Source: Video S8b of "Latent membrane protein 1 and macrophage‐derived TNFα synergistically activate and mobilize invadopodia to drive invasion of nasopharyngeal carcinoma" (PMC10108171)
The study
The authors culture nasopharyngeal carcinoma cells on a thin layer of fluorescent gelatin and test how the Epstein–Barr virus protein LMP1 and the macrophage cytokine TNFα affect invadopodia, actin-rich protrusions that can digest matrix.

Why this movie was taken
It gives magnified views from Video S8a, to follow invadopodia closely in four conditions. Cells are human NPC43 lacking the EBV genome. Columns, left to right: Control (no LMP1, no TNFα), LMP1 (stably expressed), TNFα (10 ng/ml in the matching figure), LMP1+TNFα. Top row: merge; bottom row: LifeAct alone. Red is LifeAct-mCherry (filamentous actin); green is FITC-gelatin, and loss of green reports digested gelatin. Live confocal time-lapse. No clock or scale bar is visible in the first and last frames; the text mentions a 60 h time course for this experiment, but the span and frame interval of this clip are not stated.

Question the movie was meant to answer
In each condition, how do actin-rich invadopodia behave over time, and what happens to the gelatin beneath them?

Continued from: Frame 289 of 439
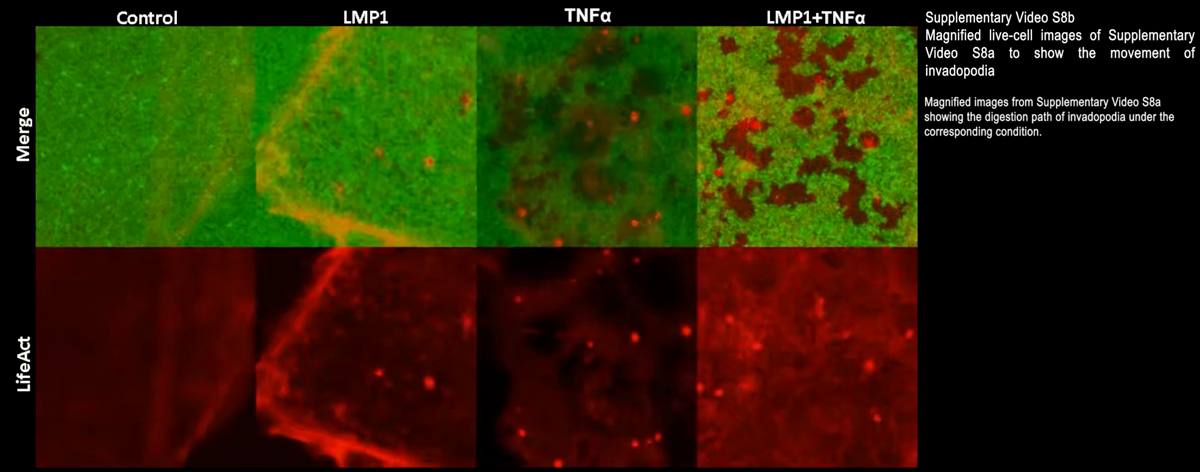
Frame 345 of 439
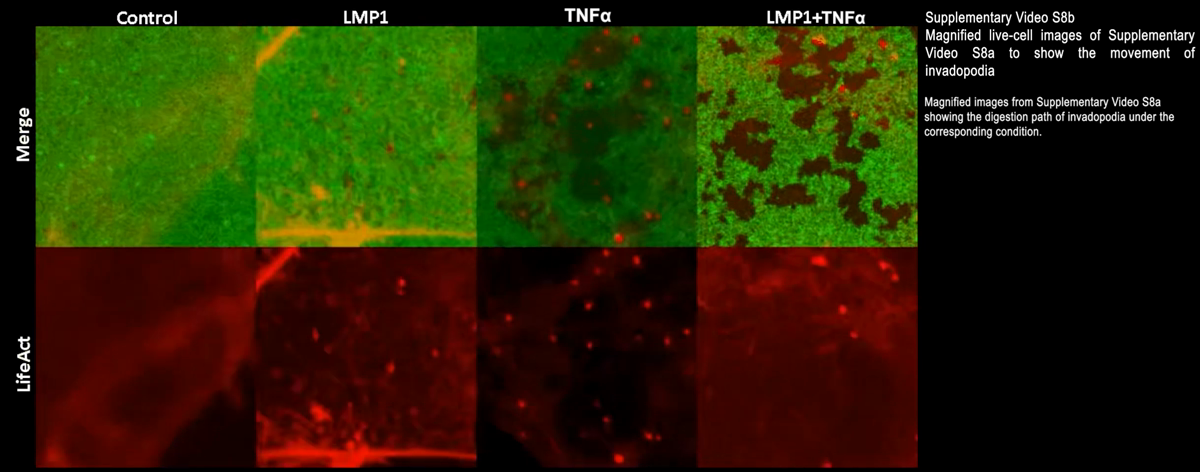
The LMP1+TNFα cell shifts its invadopodia out of much of the eroded area, leaving the pits as a record. Several cores crowd at the left around frame 308, and the pits there become a broader, more continuous patch, consistent with a local burst of digestion. Cores then thin out and actin concentrates toward the upper right, leaving only a few there by frame 345. The path-cutting core on the right is gone, its pit end empty, and the lower pits barely change, suggesting that erosion largely stops where cores are lost.

The TNFα cell forms or brightens scattered small cores, most of them over already FITC-poor areas, while its enlarged central pits now nearly meet and keep only sparse actin. Its eroded area hardly grows, perhaps because little gelatin remains within reach of these cores.

The LMP1 cell spreads its corner out of view. Its central pair dims but persists, one core until about frame 338 and the other throughout, over a faint FITC loss. A large actin body near the lower edge holds its place from about frame 311 to 345 while FITC beneath it falls by about a third, so it is probably an invadopodium rather than a ruffle or bleb. The many small, changing puncta around it leave no clear pits. The control edge thickens and forms spikes around frame 326, without puncta or gelatin loss.

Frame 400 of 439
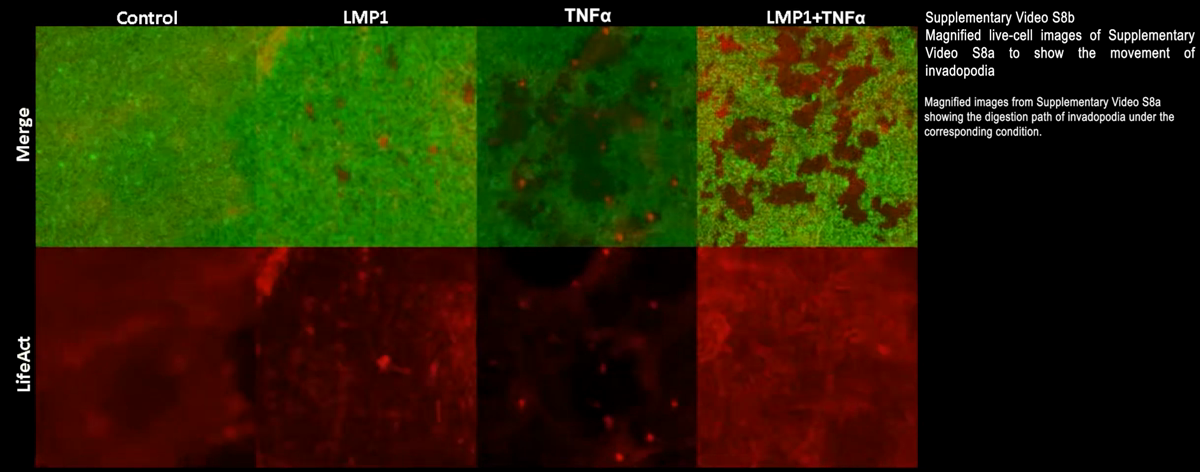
The LMP1+TNFα cell stops building focal invadopodia here and spreads its actin into a diffuse, finely fibrous network. Its last upper-right cores fade by about frame 373, after a modest extension of the neighbouring pit. The network is clear only from frame 382, after erosion had already levelled off near 29% of the field, so it did not cause the slowing. LifeAct abundance alone does not predict erosion; focused cores seem to be required.

The LMP1 cell adds more small pits. An upper core is bright around frames 367–375 and gone by 382, yet FITC there stays reduced by about 40%. A lower core bright from frame 363 to 382 has largely faded by 400 and leaves a similar spot. With the older right-hand pit also dark and nearly free of actin, holes outlast cores at three sites, so these are degradative invadopodia. Their reach is small, though: less than 1% of the field. A neighbouring core holds its place throughout, while a large body at frame 391 is gone by 400.

The TNFα cell keeps fewer cores, about two-thirds of them over eroded gelatin, and its pits no longer grow. The rounded, LifeAct-free area at its upper left lies within the cell in the whole-cell view, so it is probably a vacuole-like body. The control spreads back over the gelatin by frame 400, without puncta or holes.

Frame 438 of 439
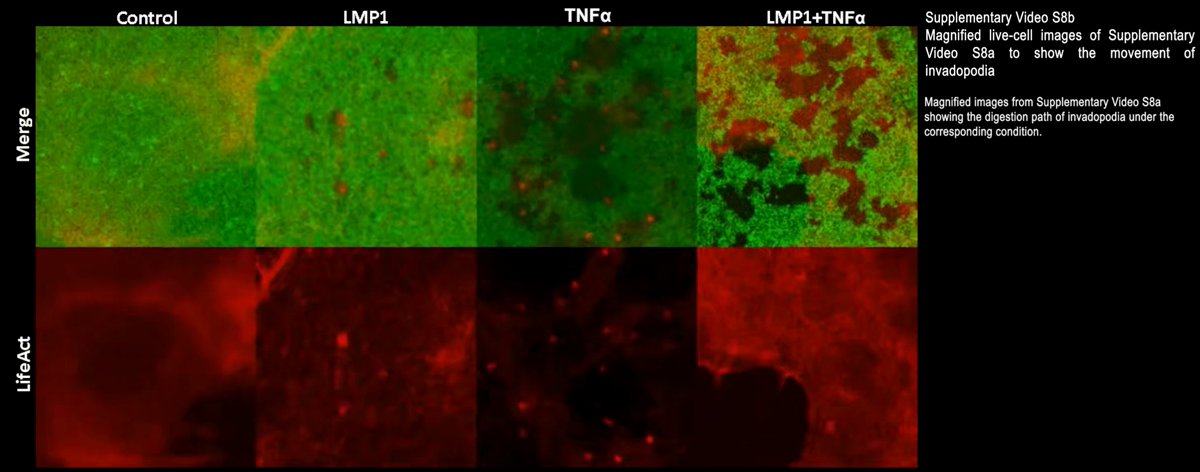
The LMP1+TNFα cell ends the clip by uncovering its own digestion record. Its diffuse network briefly organises into a star of radiating actin fibres at frame 406, gone by 413 and of unknown function. From about frame 420 the lower-left margin withdraws quickly, baring nearly a quarter of the field by 429, probably by contraction or lost adhesion. The bare gelatin holds sharp FITC-free pits with no LifeAct above them, so actin masking is excluded there and the matrix loss is lasting. Bundles gather at the edge by 432, and the margin then re-advances slightly. Pits barely grow, as expected without many focal cores.

The LMP1 cell now has at least six small FITC-poor spots. An upper core persists from frame 425 to 438 beside one that deepens, but the spots stay separate and together cover about 1% of the field, so its digestion remains punctate and no broad path forms. The TNFα cell shows a smaller LifeAct-poor area at its upper left and brightens several cores over already eroded gelatin without enlarging the pits, suggesting reuse of old sites. The control edge withdraws too, but bares gelatin without holes, so withdrawal alone does not make them.

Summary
Invadopodia couple a local actin core to proteases such as MT1-MMP (known from other work; not imaged here), so LifeAct shows the core and lost FITC-gelatin shows accumulated digestion. The control cell shifted its edges but formed no distinct puncta or new holes. The LMP1 cell built puncta from frame 1, several long-lived, but its first clear pit appeared only near frame 253; by 438 at least six small pits covered about 1% of the field. The TNFα cell anchored clusters whose gelatin dimmed from about frame 40. By frame 93 its pits outlasted the actin; cores dwindled and returned inside them, and pit area levelled off by about 290. The LMP1+TNFα cell showed puncta behind its margin by frame 27, then irregular pits that grew from about 3% of the field at 169 to 19% at 240, fastest around 182–207. One core led an extending pit at frames 265–289. As focal cores thinned, erosion levelled off near 29% by 345; a diffuse actin network followed by 382. Withdrawal at 420–429 exposed lasting, actin-free holes.

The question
The movie answers partly. Control: no clear invadopodia, no gelatin loss. LMP1: dynamic, sometimes persistent puncta with late, small, separate pits, some outlasting their actin (frames 269–277, 382–400). TNFα: mostly anchored, renewing cores over broadening local pits (frames 93–240). LMP1+TNFα: cores shift or are replaced at pit borders, leaving connected, winding paths (frames 169–289); frame 438 confirms matrix loss without actin masking. The contrast is clear in extent and pattern of digestion, not in whether LMP1 puncta can digest. Each condition is one selected part of one cell, cells enter and leave it, and timing is unknown. The movie cannot establish rates, typical behaviour, synergy, or whether moving cores are single structures or successive ones.

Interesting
First, LMP1 puncta can persist long before a pit shows, perhaps because protease delivery limits them more than actin assembly. This is why puncta need matched matrix loss to count as invadopodia (PMC4103095). Confidence is moderate; shallow early digestion may go undetected. Imaging MT1-MMP-pHluorin with cortactin, and measuring FITC loss per core lifetime, would test this.

Second, after frame 290 about two-thirds of TNFα cores sat on already eroded gelatin that covered about a quarter of the field, whereas LMP1+TNFα cores showed little such preference. During its fastest erosion (frames 182–240), about 70% of LMP1+TNFα cores lay close to a pit border, against 22% of the field. TNFα cores also favoured borders then, so the difference is one of degree. The combination might alter adhesion or core renewal so that digestion spreads. Confidence is moderate within these fields, low as a general effect. Photoactivatable actin, to separate creeping from replacement, would test it.

Third, the LMP1+TNFα cell loses focal cores as erosion levels off (about frames 320–345), and only later builds a fibrous network. The network is therefore more likely a consequence or a separate switch than the cause, perhaps tied to cell-cycle stage, contractility or loss of nearby matrix. The order is fairly clear, its cause unknown. A cell-cycle reporter, ROCK inhibition, or moving the cell onto fresh gelatin could distinguish these.

